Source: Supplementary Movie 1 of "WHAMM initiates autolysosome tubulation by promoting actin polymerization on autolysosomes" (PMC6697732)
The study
The authors work with cultured normal rat kidney (NRK) cells deprived of nutrients, which triggers autophagy. Autophagosomes fuse with lysosomes to form autolysosomes, whose membrane is later recycled into new lysosomes, partly through thin membrane tubules. The authors test whether WHAMM, a protein that promotes actin assembly and can bind membranes and microtubules, has a role in autophagy.

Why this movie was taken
It is part of the description of where WHAMM is found in living cells. Wild-type NRK cells stably expressing GFP-WHAMM (shown in blue) were transfected with LAMP1-mCherry (shown in yellow), a marker of the membrane of lysosomes and autolysosomes. They were starved for 8 h, then imaged live by confocal microscopy; images in the matching figure were deconvolved. Single panel, both channels merged. The printed clock runs from 0 to 6.68 min; the frame interval is not stated. The length of the scale bar is not stated for the movie.

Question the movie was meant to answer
Where is WHAMM relative to LAMP1-positive compartments in starved cells, and does this change over time?

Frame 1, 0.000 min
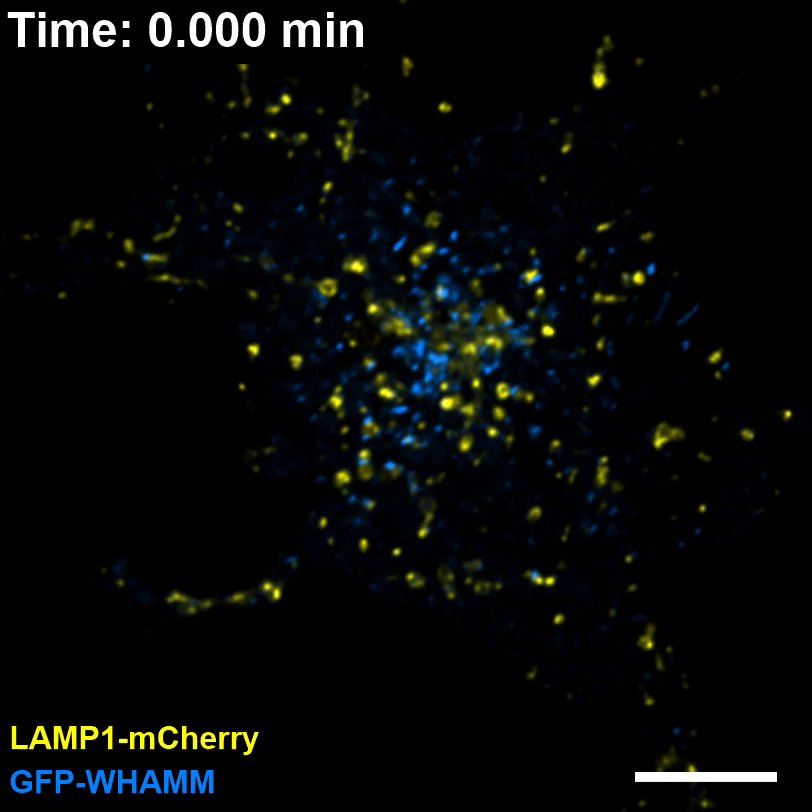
After 8 h of starvation, this NRK cell should be moving from digestion to recovery. In other work on these cells, autolysosomes break down captured cytoplasm, the released nutrients reactivate mTOR, and autolysosome membrane is then drawn out into LAMP1-positive tubules that pinch off as proto-lysosomes. Tubulation needs PI(4,5)P2, clathrin and kinesin pulling along microtubules. WHAMM could contribute because it binds membranes and microtubules and activates the Arp2/3 complex, which builds branched actin able to push or deform membrane. The movie asks whether WHAMM sits on LAMP1 compartments, and whether it stays.

LAMP1 marks many separate compartments, from a central cluster out into the cell's extensions. Some are rings, a limiting membrane around an unlabelled lumen, as expected of swollen autolysosomes; small spots are probably lysosomes, and a few short, elongated profiles could be tubules or stretched organelles. LAMP1 alone cannot separate these classes.

WHAMM forms puncta and short rods, densest in the cell centre. Most are separate from LAMP1, but some abut a compartment or overlap part of it, as patches rather than complete coats. The central pool may partly be ER–Golgi membrane, where WHAMM is known to reside. One frame cannot distinguish recruitment from chance proximity in this crowded region; persistent contact or joint movement would.

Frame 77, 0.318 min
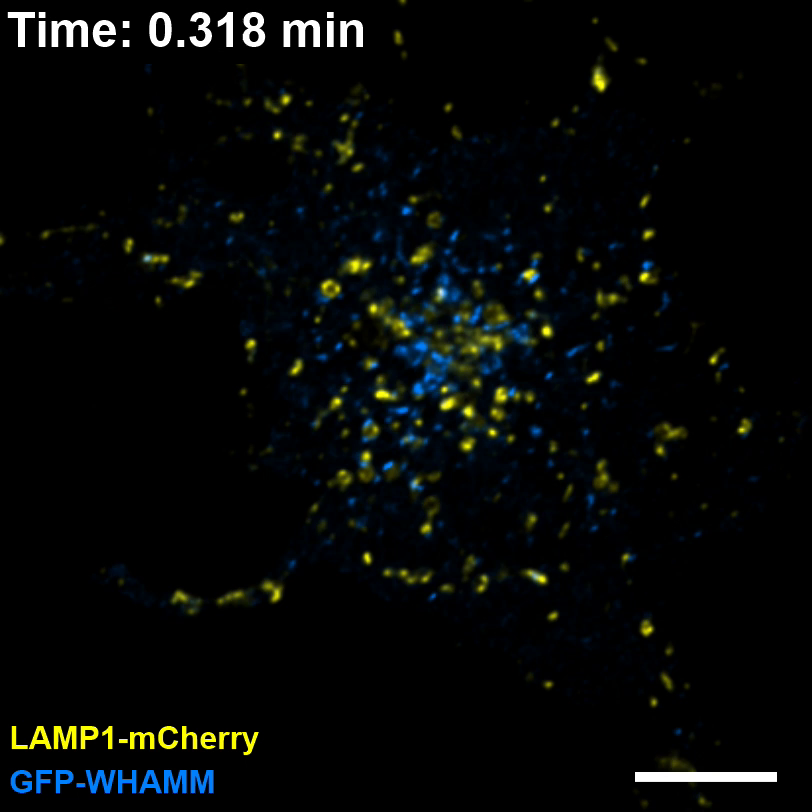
WHAMM stays with a subset of LAMP1 compartments over these 19 s, which makes chance overlap less likely for those pairs. In the left extension a WHAMM patch remains at one end of a short LAMP1 rod. Near the lower cell edge, a patch stays on a compartment as it changes shape, and others persist beside compartments right of the centre. WHAMM remains confined to part of each organelle, as expected if it binds a local membrane domain, though neighbouring organelles held together would look similar.

Small peripheral LAMP1 organelles relocate within seconds, consistent with motor transport along microtubules, while several larger central rings barely move. In the left extension LAMP1 now forms a thin, beaded line without obvious WHAMM; it could be a reformation tubule or a row of small lysosomes.

WHAMM also forms thin, shifting streaks without LAMP1 toward the right edge, perhaps microtubule-associated or on ER–Golgi tubules. Neither actin nor microtubules are labelled, so WHAMM's activity at these sites is unknown.

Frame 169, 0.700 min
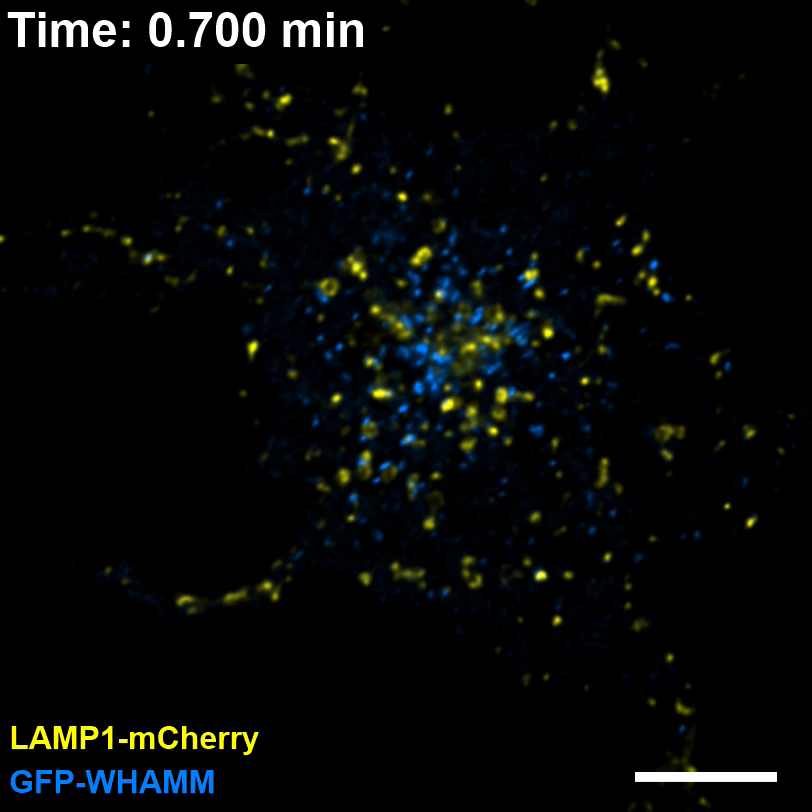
WHAMM's association with selected LAMP1 compartments now lasts through another 23 s, favouring a stable membrane domain or tether over passing contact. The patch on the short rod in the left extension stays in place. Another remains on the lower-edge compartment as it changes from elongated to compact, so WHAMM's presence does not by itself mean that a tubule is growing. WHAMM also stays against one side of a ring left of the centre and beside a compartment at the upper right of the central cluster.

Elsewhere LAMP1 membranes remodel without an obvious WHAMM patch: right of the centre, two irregular profiles become more elongated. This could be tubulation, stretching by motors, or neighbouring organelles lining up. The LAMP1 line in the left extension persists but is still beaded, and no bead is clearly seen pinching off.

Most central WHAMM remains separate from LAMP1, consistent with a sizeable pool on other membranes.

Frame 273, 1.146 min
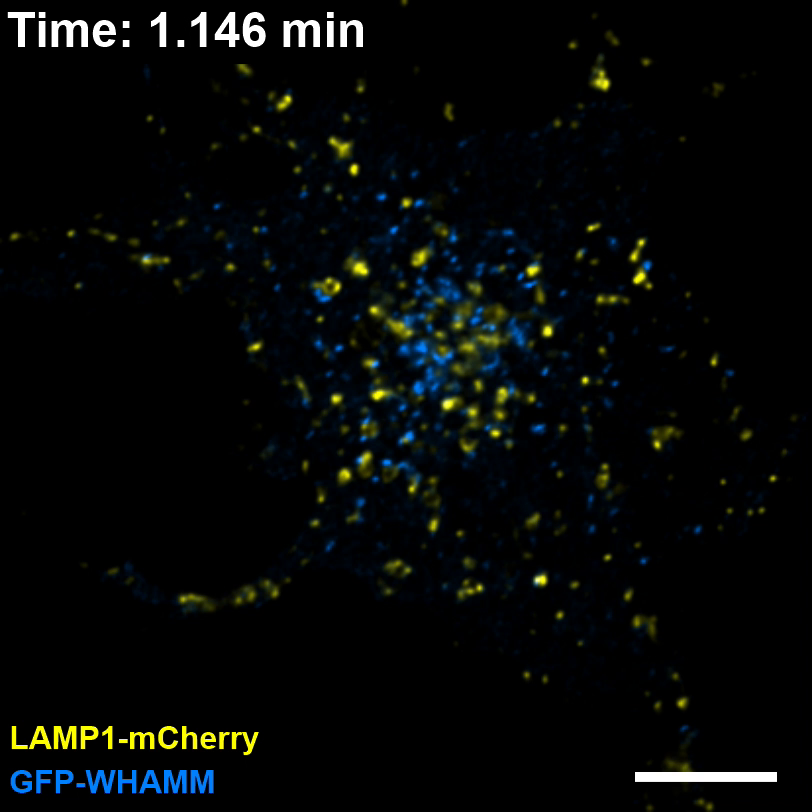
Over these 27 s LAMP1 membranes change shape reversibly. Right of the centre, the lower of the two elongated profiles becomes compact again, while the upper one keeps its thin extension. An elongated compartment near the lower edge rounds into a ring. Shortening argues against reading every elongated profile as a committed reformation tubule; transient motor pulling, or organelles rotating or shifting out of the focal plane, could do the same.

On the ring left of the centre WHAMM spreads into a larger crescent, and near the end of the interval a short LAMP1 protrusion appears at one end of that crescent. Membrane being drawn out beside a WHAMM-marked domain would give this order, though a small lysosome docking there would look alike. WHAMM also stays on the rod in the left extension and on the bright lower-edge compartment, so these contacts now last over a minute. Others are shorter-lived: below the central cluster, WHAMM and LAMP1 overlap on one compartment for most of the interval, then largely separate near the end. WHAMM may have dissociated, or a WHAMM-bearing neighbour may have moved away.

The LAMP1 line in the left extension now looks more like separate spots, which favours a row of small lysosomes, although unseen tubule fission remains possible.

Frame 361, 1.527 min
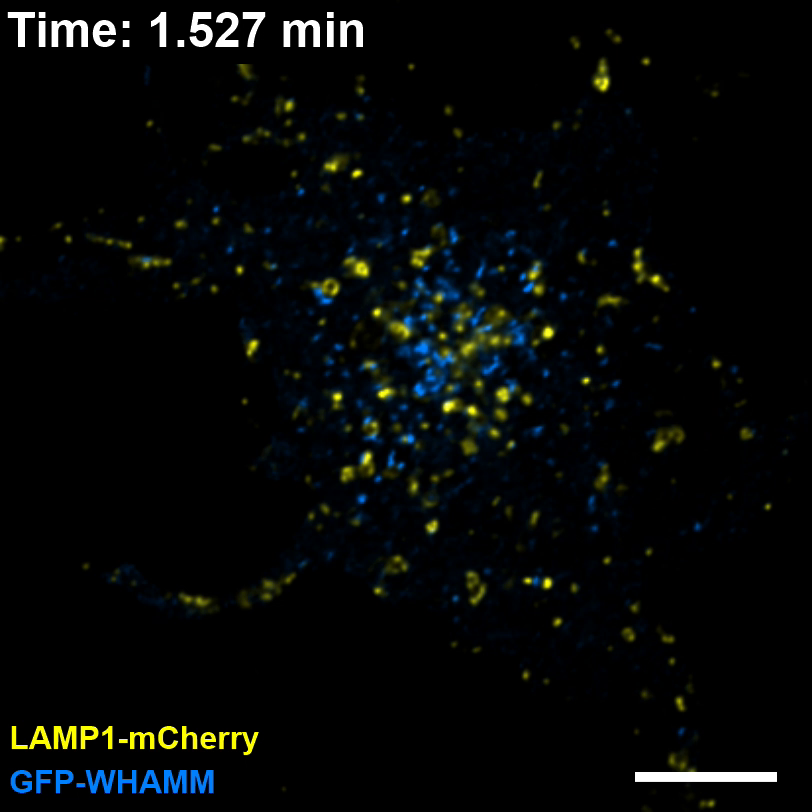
WHAMM now sits between two LAMP1 profiles in the bright lower-edge compartment. This had been a compact body with a WHAMM patch, but late in the interval it spreads into a short row with LAMP1 at each end. WHAMM could mark a membrane neck or narrow bridge there, or two neighbouring organelles may have moved apart around a WHAMM-bearing membrane. No complete separation shows that fission occurred.

On the ring left of the centre the WHAMM crescent reaches about twice its extent at the start of the movie. It lies against both the ring and the short LAMP1 protrusion, so WHAMM is placed at the base of an extension rather than along it. WHAMM persists on the left-extension rod, but it is lost from beside the upper-right compartment, which rearranges into a bent chain. Contact therefore lasts for different times on different organelles.

Above and right of the central cluster, a thin LAMP1 profile without obvious WHAMM appears and shifts outward over several seconds, probably a motor-driven tubule or a stretched lysosome. The left-extension LAMP1 line looks more continuous again, so the preference for a row of separate lysosomes is weakened.

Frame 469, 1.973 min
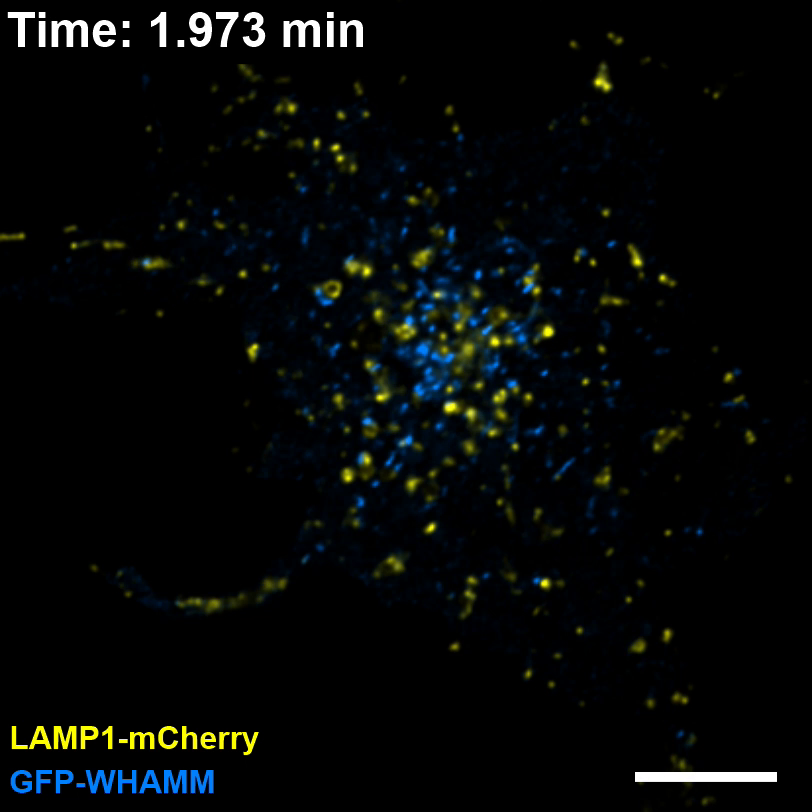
WHAMM newly joins a large LAMP1 compartment just above the ring left of the centre. A WHAMM streak comes to lie along its edge at about 1.6 min, the compartment briefly throws out a LAMP1 extension beside the streak, and a bright patch then stays at that end. This looks like arrival of WHAMM on another membrane or filament followed by retention, although a docked WHAMM-bearing organelle would look similar. WHAMM also remains on the ring left of the centre and on the left-extension rod.

Elsewhere LAMP1 membranes without an obvious WHAMM patch lengthen and then break up. Above and left of the central cluster, a compact compartment stretches into a long profile within about 8 s, bends into a knobbly chain, and ends as separate spots. This order would fit a reformation tubule dividing into proto-lysosomes, but clustered lysosomes dispersing, or a connecting membrane leaving focus, would look the same. At the lower edge the three-part row is lost: WHAMM stays beside the brighter LAMP1 body while the other LAMP1 end disappears. Fission is possible, but separation of a neighbour explains it equally well.

Below the centre, WHAMM without LAMP1 forms a thin line that bends and vanishes, and a separate straight rod then appears farther right. These are probably WHAMM-bearing membrane tubules or microtubule-bound WHAMM.

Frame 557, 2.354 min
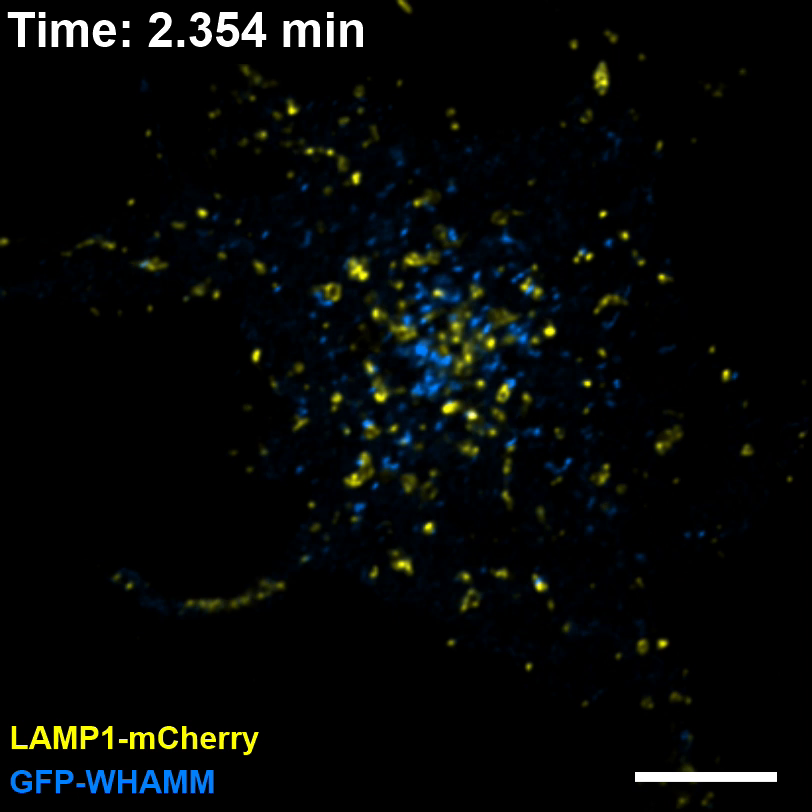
A thin, beaded LAMP1 profile forms below and right of the centre, and WHAMM comes to sit at its upper, inner end. The profile was only a faint line at the start; now its beads reach away from the cluster, separate and rejoin, and WHAMM overlaps the upper bead by the end. This is where WHAMM would be expected if it marks the base of a reformation tubule, though small lysosomes strung along one microtubule would look much the same.

WHAMM contact with LAMP1 organelles is otherwise partly stable and partly renewable. The patches on the ring left of the centre and the left-extension rod now exceed two minutes, the large compartment above that ring keeps its recent patch, and the lower-edge compartment keeps WHAMM as it reshapes. At the upper right of the central cluster, WHAMM again abuts and briefly overlaps LAMP1, so its earlier loss was not lasting.

Left of and below the centre, two LAMP1 bodies draw together into one irregular contour with WHAMM at its upper end. Fusion or tight apposition would look alike. Right of the cluster, an elongated LAMP1 profile resolves into spots, while another arches without obvious WHAMM, consistent with motor pulling or early tubulation.

The straight WHAMM rod bends into a V, and other WHAMM streaks without LAMP1 appear and vanish within seconds, so these are probably flexible membrane tubules or WHAMM along bending microtubules.

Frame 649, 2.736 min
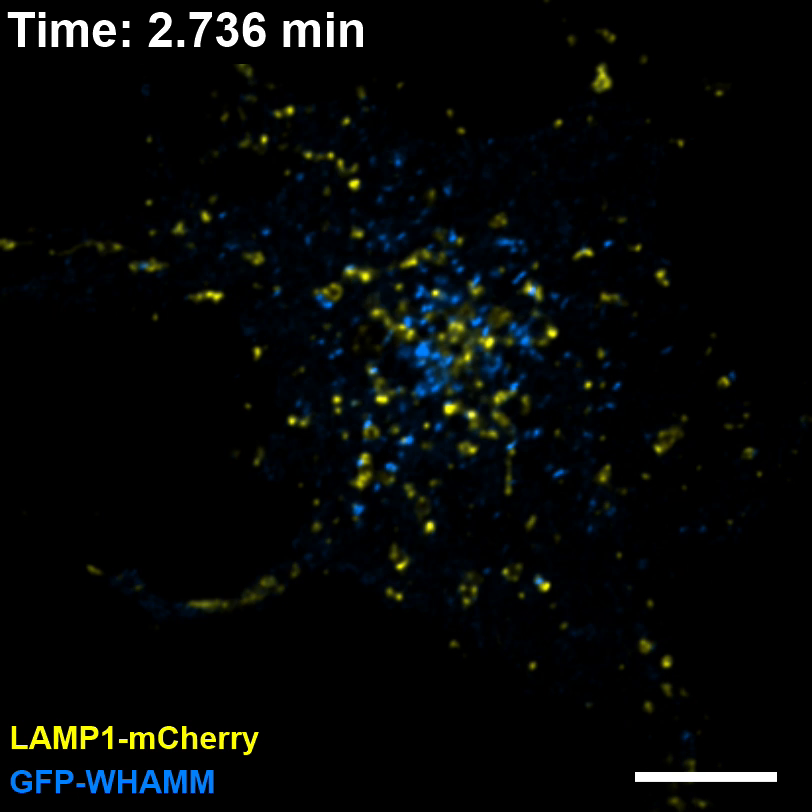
WHAMM occupies one end or side of some LAMP1 compartments as they lengthen. Above and left of the central cluster, the large compartment that has carried WHAMM at one end for about a minute stays two-lobed for about 12 s, then draws out into a narrow chain with WHAMM still at that end. This fits WHAMM marking a domain from which membrane is being pulled, though two tethered lysosomes sliding apart would look similar. Below and right of the centre, the beaded LAMP1 profile becomes thinner and straighter, with WHAMM at its upper end, as expected of a tubule under tension.

WHAMM is not evident along every thin profile: in the left extension the LAMP1 line now looks more continuous and wavy, strengthening the tubule reading, without clear WHAMM. Right of the cluster, the arched profile shortens again, so its extension was reversible.

The patches on the ring left of the centre, the left-extension rod and the lower-edge compartment persist. The two joined bodies below and left of the centre remain lobed, favouring apposition over complete fusion.

In the central pool, neighbouring WHAMM puncta run together into one patch about twice as large as any before it, through clustering of WHAMM-bearing membranes or new assembly; overlap of structures at different depths is also possible.

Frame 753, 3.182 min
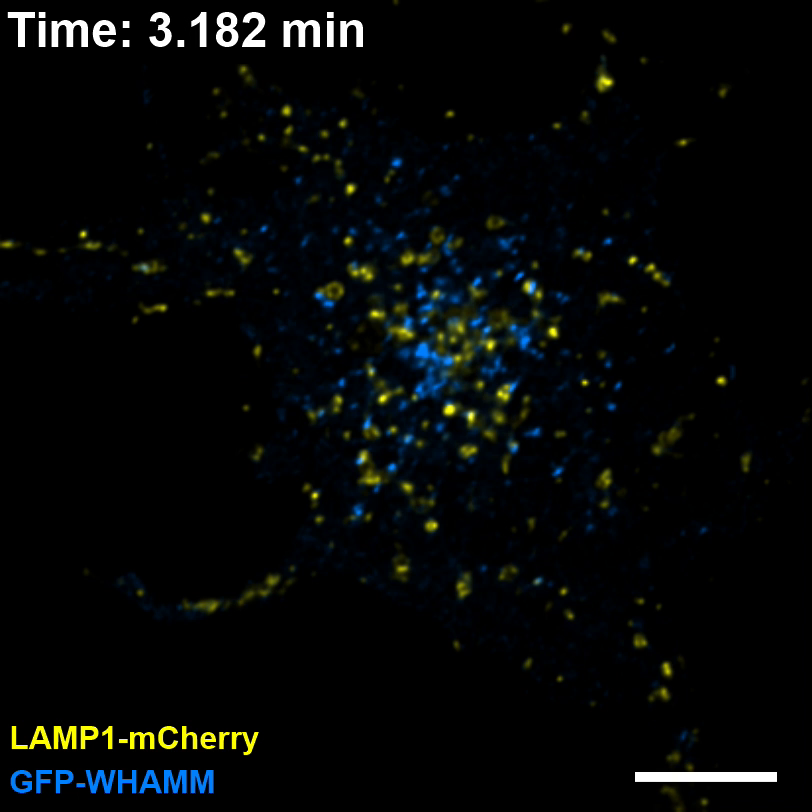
Several LAMP1 extensions collapse or break up over these 27 s, so WHAMM at one end does not keep a compartment elongated. Below and right of the centre, the thin beaded profile shortens to a stub with WHAMM still near its upper end, suggesting retraction, although part may have broken off or left focus. Above and left of the cluster, the narrow chain contracts into a lobed body that keeps a WHAMM patch at the same end, so the contact outlasts the change of shape.

The lower-edge compartment loses its long-lived pairing: its bright LAMP1 body parts from the WHAMM patch within a few seconds, and the WHAMM spot left behind carries only a little LAMP1. This would fit fission at a WHAMM-marked site, or two touching organelles separating. WHAMM persists on the ring, the left-extension rod and the joined bodies below and left of the centre.

Below that rod, a compact LAMP1 body without obvious WHAMM draws out to nearly twice its length within about 8 s, becomes beaded, and then parts into two pieces, one of which moves off as a short, bending rod. The order of extension, beading and separation fits tubulation and fission, though neighbours sliding apart remains possible. The wavy left-extension line also resolves into spots, as tubule breakup or lysosome dispersal would produce.

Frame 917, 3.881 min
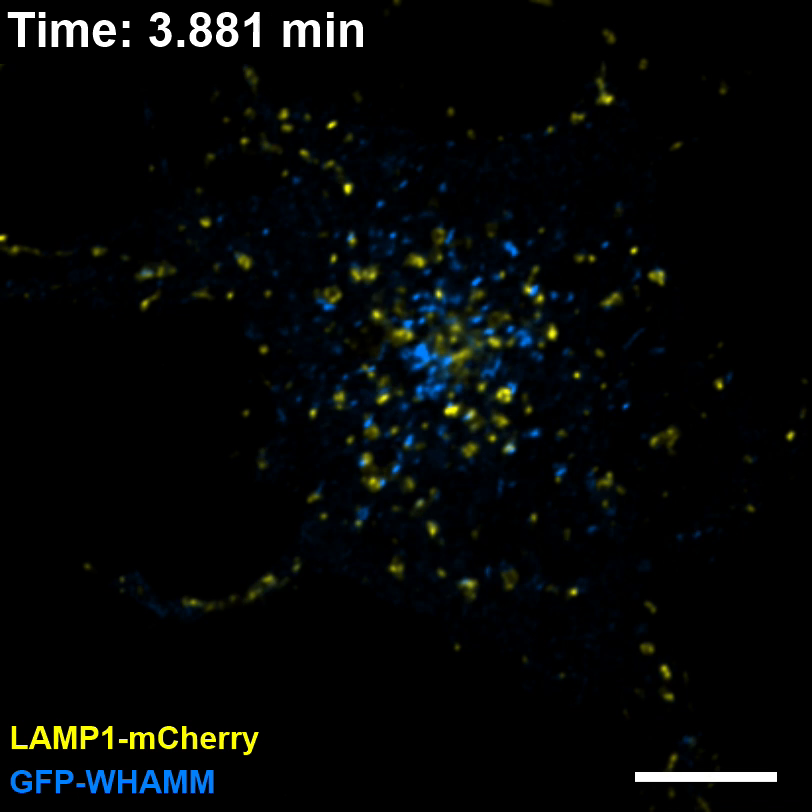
WHAMM now marks one pole of a ring-like LAMP1 compartment in the left part of the cell, near the base of the left extension, and membrane at that pole draws out. A weak patch appears there at about 3.3 min; a knob and then a short neck form at the same pole, with WHAMM where the neck meets the body. This is consistent with a WHAMM-marked bud, an early step in tubulation, though a small WHAMM-bearing lysosome docking there could resemble it.

WHAMM also remains on some compartments after their elongated shape is lost. The stub below and right of the centre fades or shortens over about 20 s, leaving a compact body that WHAMM largely overlaps. This favours retraction into a WHAMM-bearing organelle, although detachment or loss of focus remains possible. WHAMM persists beside the ring left of the centre, on the left-extension rod and on the joined bodies below the ring, so the first two contacts have lasted nearly four minutes.

Membrane shape also changes without clear WHAMM. Near the upper right edge, a compact LAMP1 compartment draws out into a thin profile with a bright base, consistent with motor pulling or early tubulation. Right of the cluster, a chain of LAMP1 spots gathers largely into one compact body, through clustering, fusion or tubule recoil.

WHAMM without LAMP1 briefly forms fine streaks radiating from the central pool, which fits microtubule-associated WHAMM or thin membrane tubules.

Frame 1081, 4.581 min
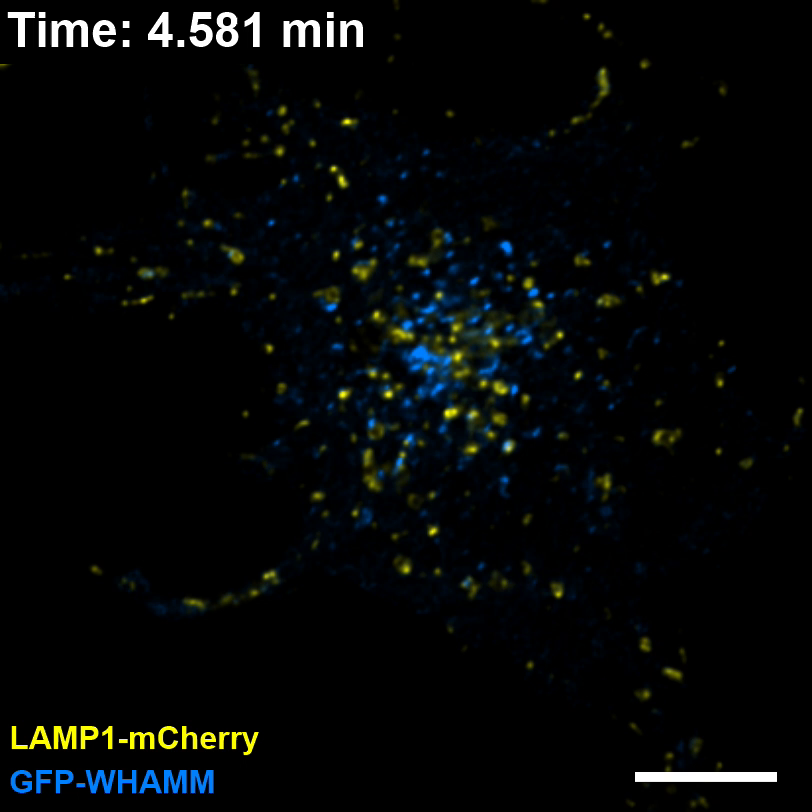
WHAMM sits at the base of a thin LAMP1 tubule that now grows from the ring-like compartment in the left part of the cell. The neck at its WHAMM-marked pole extends into a narrow process, first at about 4.0 min and most clearly at 4.58 min, while the WHAMM patch brightens at the junction and leaves most of the process uncovered. This supports a role at initiation, where branched actin could help deform the membrane before motors pull it out, but actin is not labelled here.

WHAMM contact elsewhere stays stable at a few sites. The patches on the ring left of the centre and on the left-extension rod now exceed four and a half minutes. WHAMM also still overlaps the compact body left by the shortened stub, with no new extension, so its presence is not sufficient for visible tubulation. The joined bodies below the ring no longer carry clear WHAMM.

Near the upper right edge, the LAMP1 profile lengthens into a thin, curved line without obvious WHAMM, probably a tubule pulled along microtubules or small lysosomes lining up there. Above and left of the cluster, a chain shortens to a short rod beside separate spots, through fission, recoil or dispersal. The compact body right of the cluster separates within seconds into two smaller bodies, which favours clustered neighbours over lasting fusion as the explanation for its assembly.

